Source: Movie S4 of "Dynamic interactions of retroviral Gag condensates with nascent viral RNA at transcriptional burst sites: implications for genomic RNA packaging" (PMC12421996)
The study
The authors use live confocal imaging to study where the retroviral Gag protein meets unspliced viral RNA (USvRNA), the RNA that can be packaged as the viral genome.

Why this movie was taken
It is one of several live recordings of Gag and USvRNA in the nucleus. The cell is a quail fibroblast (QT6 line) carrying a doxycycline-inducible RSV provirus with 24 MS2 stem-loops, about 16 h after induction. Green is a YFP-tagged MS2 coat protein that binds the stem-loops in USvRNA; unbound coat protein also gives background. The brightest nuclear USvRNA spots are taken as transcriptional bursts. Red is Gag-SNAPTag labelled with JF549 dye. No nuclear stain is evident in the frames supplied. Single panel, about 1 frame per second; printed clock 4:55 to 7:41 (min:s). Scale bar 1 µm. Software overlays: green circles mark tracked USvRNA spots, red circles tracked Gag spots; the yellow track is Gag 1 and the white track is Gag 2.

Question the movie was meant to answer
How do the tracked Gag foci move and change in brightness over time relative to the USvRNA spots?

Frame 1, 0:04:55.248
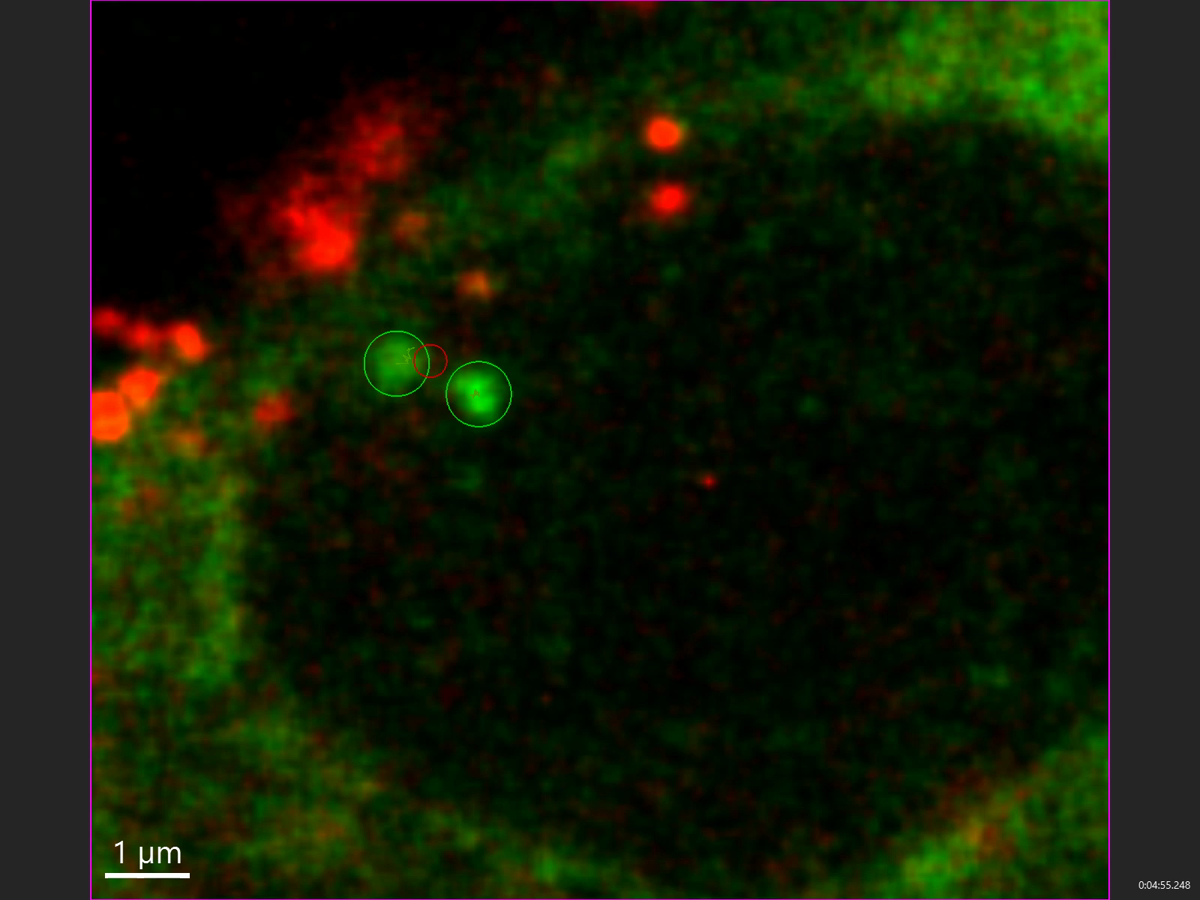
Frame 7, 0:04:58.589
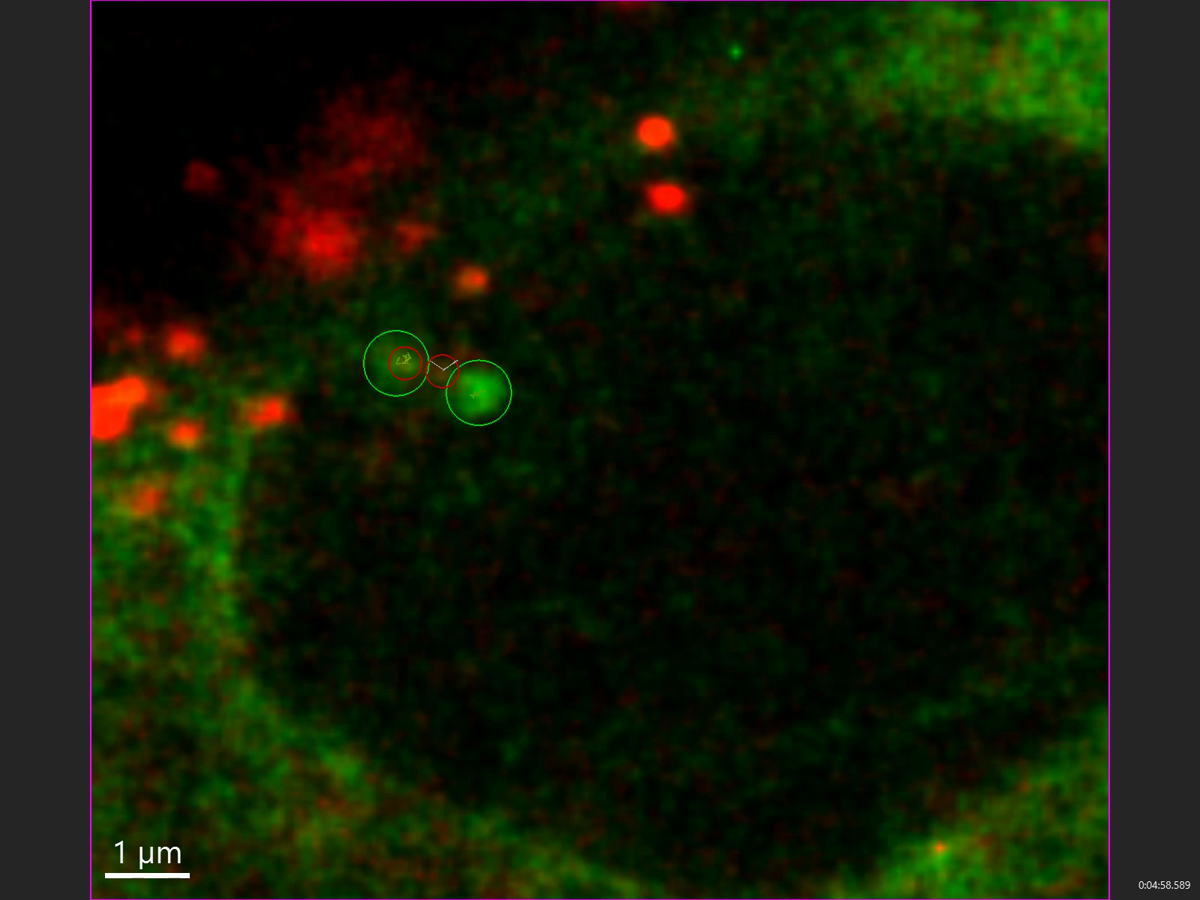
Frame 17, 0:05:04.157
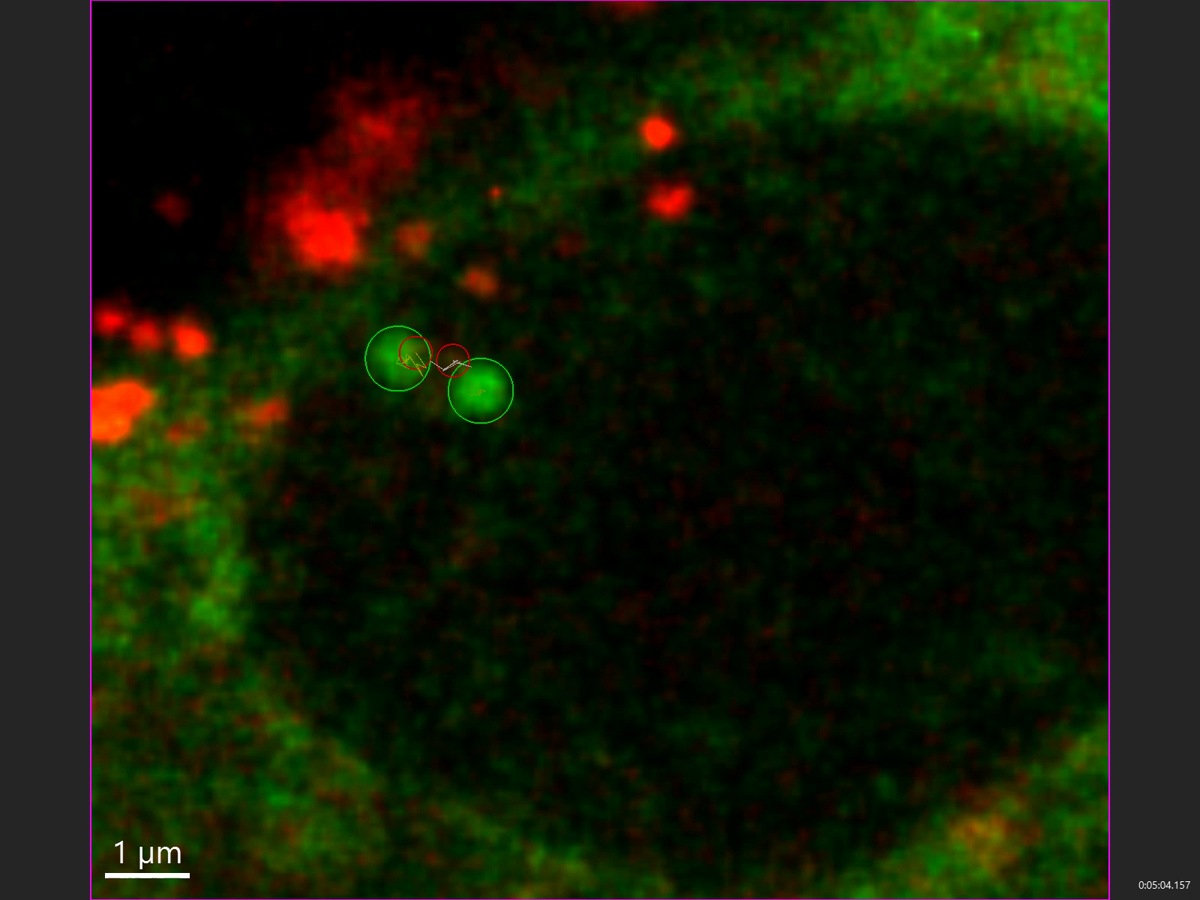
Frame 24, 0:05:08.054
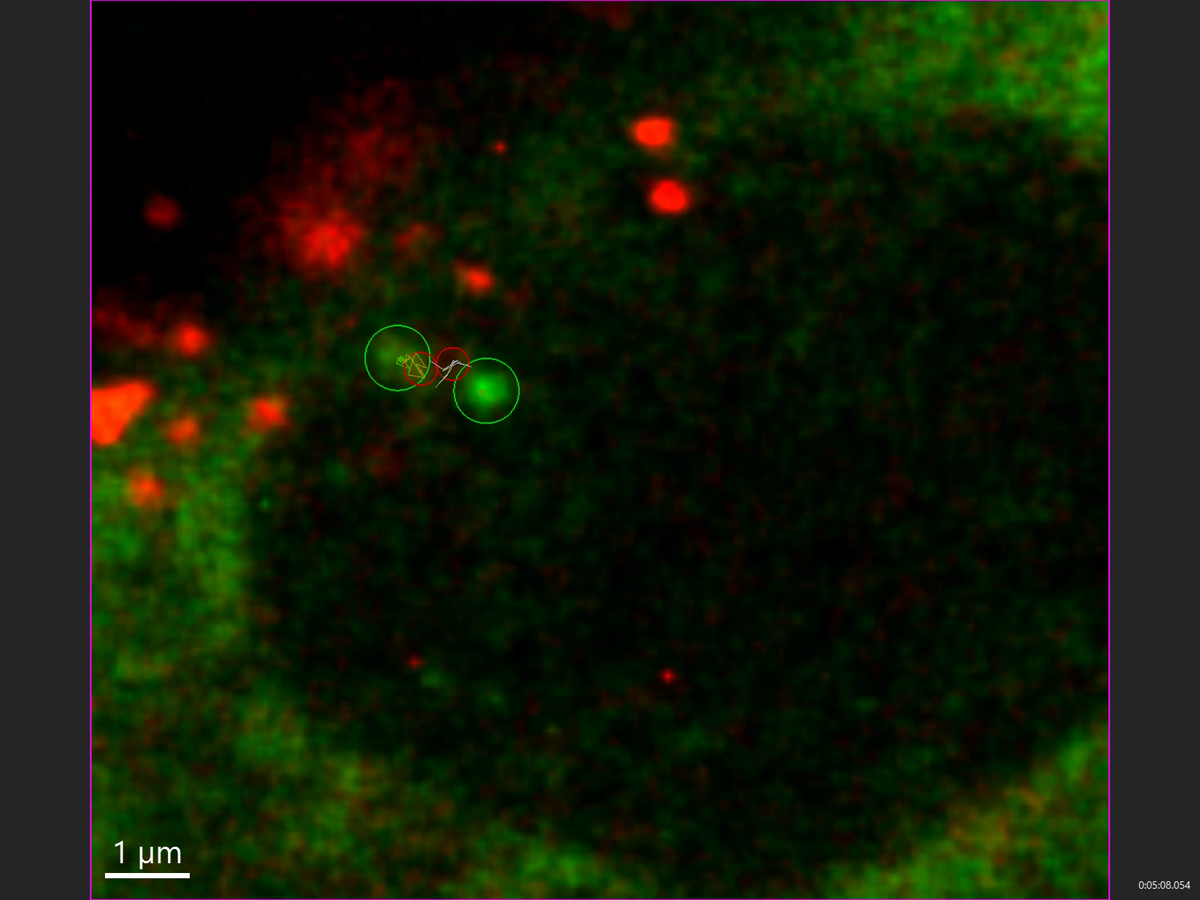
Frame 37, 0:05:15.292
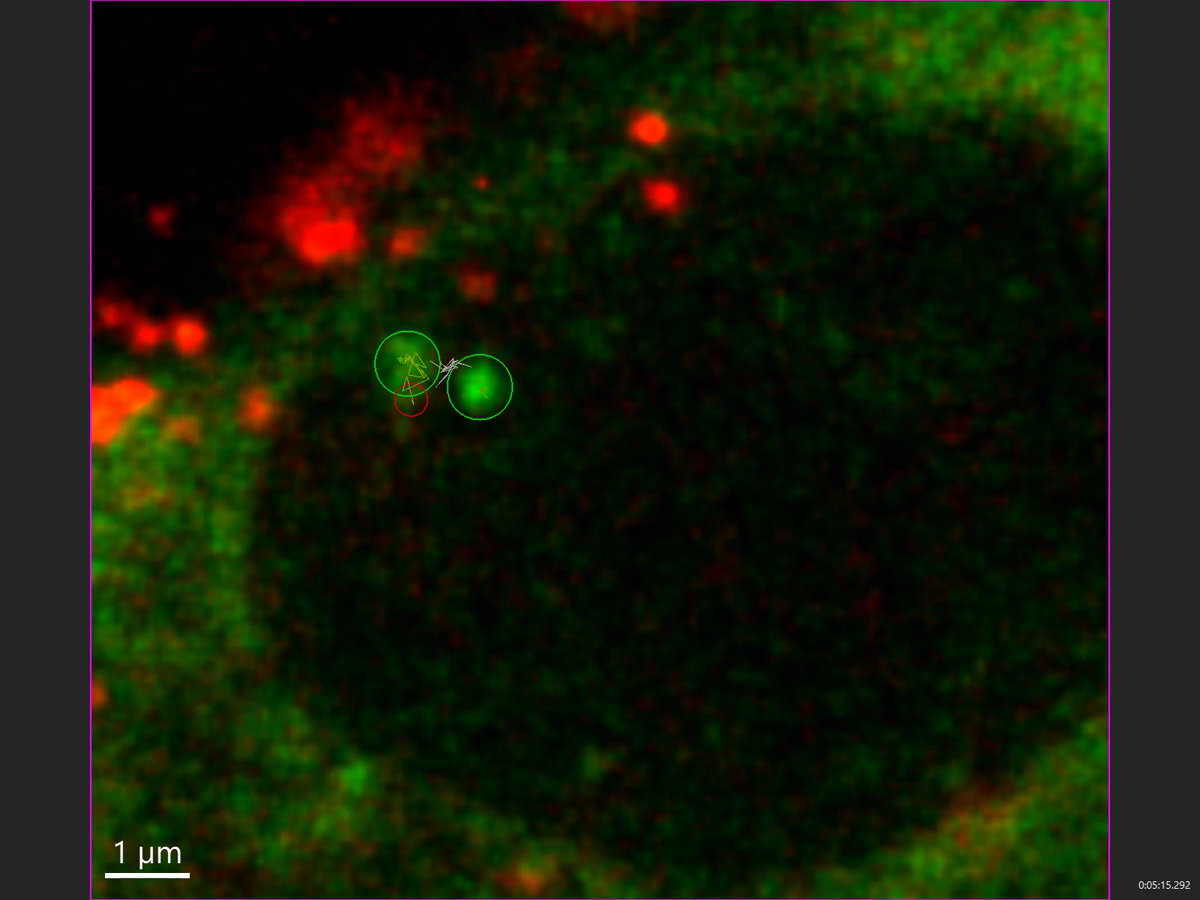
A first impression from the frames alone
Outer RNA and tracked Gag brighten in alternation, so their overlap may be projection. Frames show: the outer RNA repeatedly brightens with marginal Gag, while tracked Gag and some cytoplasmic Gag foci dim; marginal Gag is bright near frames 1, 17, 35, 67, 120 and 137 and dim between many of these. Notes measured correlations of about 0.8 for RNA with marginal Gag and about -0.6 for RNA with Gag 1 and Gag 2. Inference: a recurring depth change would do this if the RNA and the Gag foci are sharpest at different depths, so in-plane colocalisation would overstate contact. A real reciprocal relation, such as Gag reducing coat-protein binding, cannot account for marginal Gag taking part.

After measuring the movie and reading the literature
Focus wobble makes Gag and RNA alternate
In three movies of two cells, most of the quick see-saw in brightness between viral Gag and viral RNA follows a flicker seen across the whole image, and in one of them even in a neighbouring cell, so the focal plane moving through spots at different depths explains it better than Gag and RNA acting on each other.

What is missing comes first: there is no z-stack, bead record or focus log, so depth is inferred, and the true Gag-RNA distance was not measured.

The alternation in Movie S4 is real. The outer RNA rises with marginal Gag (+0.78) and falls with an untracked nuclear Gag focus and two cytoplasmic foci (-0.47 to -0.61); Gag 1 and Gag 2 zones give -0.46 and -0.42. But it is not confined to viral foci. The whole upper strip of cytoplasmic coat protein rises with the margin while the opposite corner falls. A mode built only from pixels over 2.5 µm away predicts the RNA at +0.83 (chance at most 0.28), and once removed nothing inverse is left (+0.07, +0.11). The right half of the field alone gives the same result (-0.05, 0.00); the lower half removes only part (-0.26, -0.33).

Movie S3, the same cell in a wider view, is the sharpest test because a second cell is in the field. The mode from that neighbour alone tracks Gag at +0.79 and RNA at -0.68, and removing it takes their correlation from -0.60 to -0.12. Of 14 Gag peaks starred in Fig 2C, 13 lie within 2.3 s of the neighbour's peaks. Viral biology in one nucleus is unlikely to drive a bystander's outline. S1, another cell, behaves alike (-0.51 to -0.16), but not when slow changes are kept (-0.44 unchanged). S5, a third cell, shows no fast inversion in my traces, although Gag and RNA follow its mode with opposite signs. In S6, where Gag and RNA travel together, they covary positively. The claim thus covers three movies of two cells, and only the fast swing.

Red foci go both ways (14 up, 22 down of 56 in S3), which excludes illumination flicker; lateral jitter is small. Diffuse cytoplasm agrees in sign between colours in 98% of pixels, against a gross colour offset; a small one remains possible.

The paper plots the inverse relation in Figs 1-4 and offers Gag loading RNA and leaving; depth is mentioned only for slow RNA loss. Axial-motion artefacts of this class are known (PMC7318612), so this is an artefact of a known kind.

The reader's depth idea is well supported; that overlap is projection is not shown. Opposite signs suggest different depths, by an unmeasured amount, and fixed z-stacks still support proximity. Fast z-stacks would settle it.

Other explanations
1. Real reciprocity (Gag takes RNA away or displaces coat protein): about 0.06 as the main cause of the fast swing. Against: unrelated foci, far cytoplasm and the S3 neighbour cell predict it. For: residuals of -0.12 to -0.33 under some choices, so a minor real part stays possible.
2. Axial colour offset between YFP and JF549, letting one co-located object alternate: about 0.15 as a contributor. Against: diffuse cytoplasm in S3 has the same sign in both channels in 98% of pixels; red foci alone differ in sign; the S6 complex covaries positively. An offset of a few tenths of a µm is not excluded, and would weaken the projection claim.
3. Cells breathing or tilting rather than stage or focus drift: about 0.1; same effect on intensities. Against: the neighbour moves in step in S3.
4. Lamp flicker or bleaching: about 0.01. Flicker cannot give opposite signs within one channel; bleaching is slow.
5. Lateral drift or overlays: about 0.02. Jitter is small; untracked foci without overlay show the swing.

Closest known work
PMC7318612 (Ryan 2020, opened by passages), nearest for the cause: axial motion makes intensity fluctuations in structures small relative to the axial PSF in single-plane imaging, and correction changes apparent correlations. Same artefact class; differs in being two-photon mouse cortex, not two-colour Gag-RNA contact.
PMC12421996 (source, opened): same alternation, read as biology; no field-wide reference seen.
PMC7157774 (same group 2020, opened by passages): live Gag-vRNA comigration; states that complexes leaving the nuclear plane would not be imaged, and uses fixed z-stacks for 3D. No intensity alternation in passages read.
PMC4929003, PMC13004947: search openings only.
Left as new: only the application, that this paper's fast inverse relation is shared with bystander structures.

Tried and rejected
First automatic circle finding for Gag circles in S4 (scores about 0.13) and S3 (near 0) failed; those Gag values (e.g. S3 Gag-RNA -0.05) were replaced by overlay-masked zones (S4) and a ring template (S3; a few frames poorly placed). No strict common period. A wider trend window (sigma 25) mixes slow changes into the first mode and does not remove the inversion in S1 or with the right-half mask in S4. Lower-half mask in S4 removes it only partly. S3's two other bright bursts follow the mode with opposite signs (-0.35, +0.42), as differing depths would allow. Inner RNA follows the same sign as outer RNA (+0.53), so it gives no independent sign test. S6 modes are weak, 3%. One script ran out of memory.

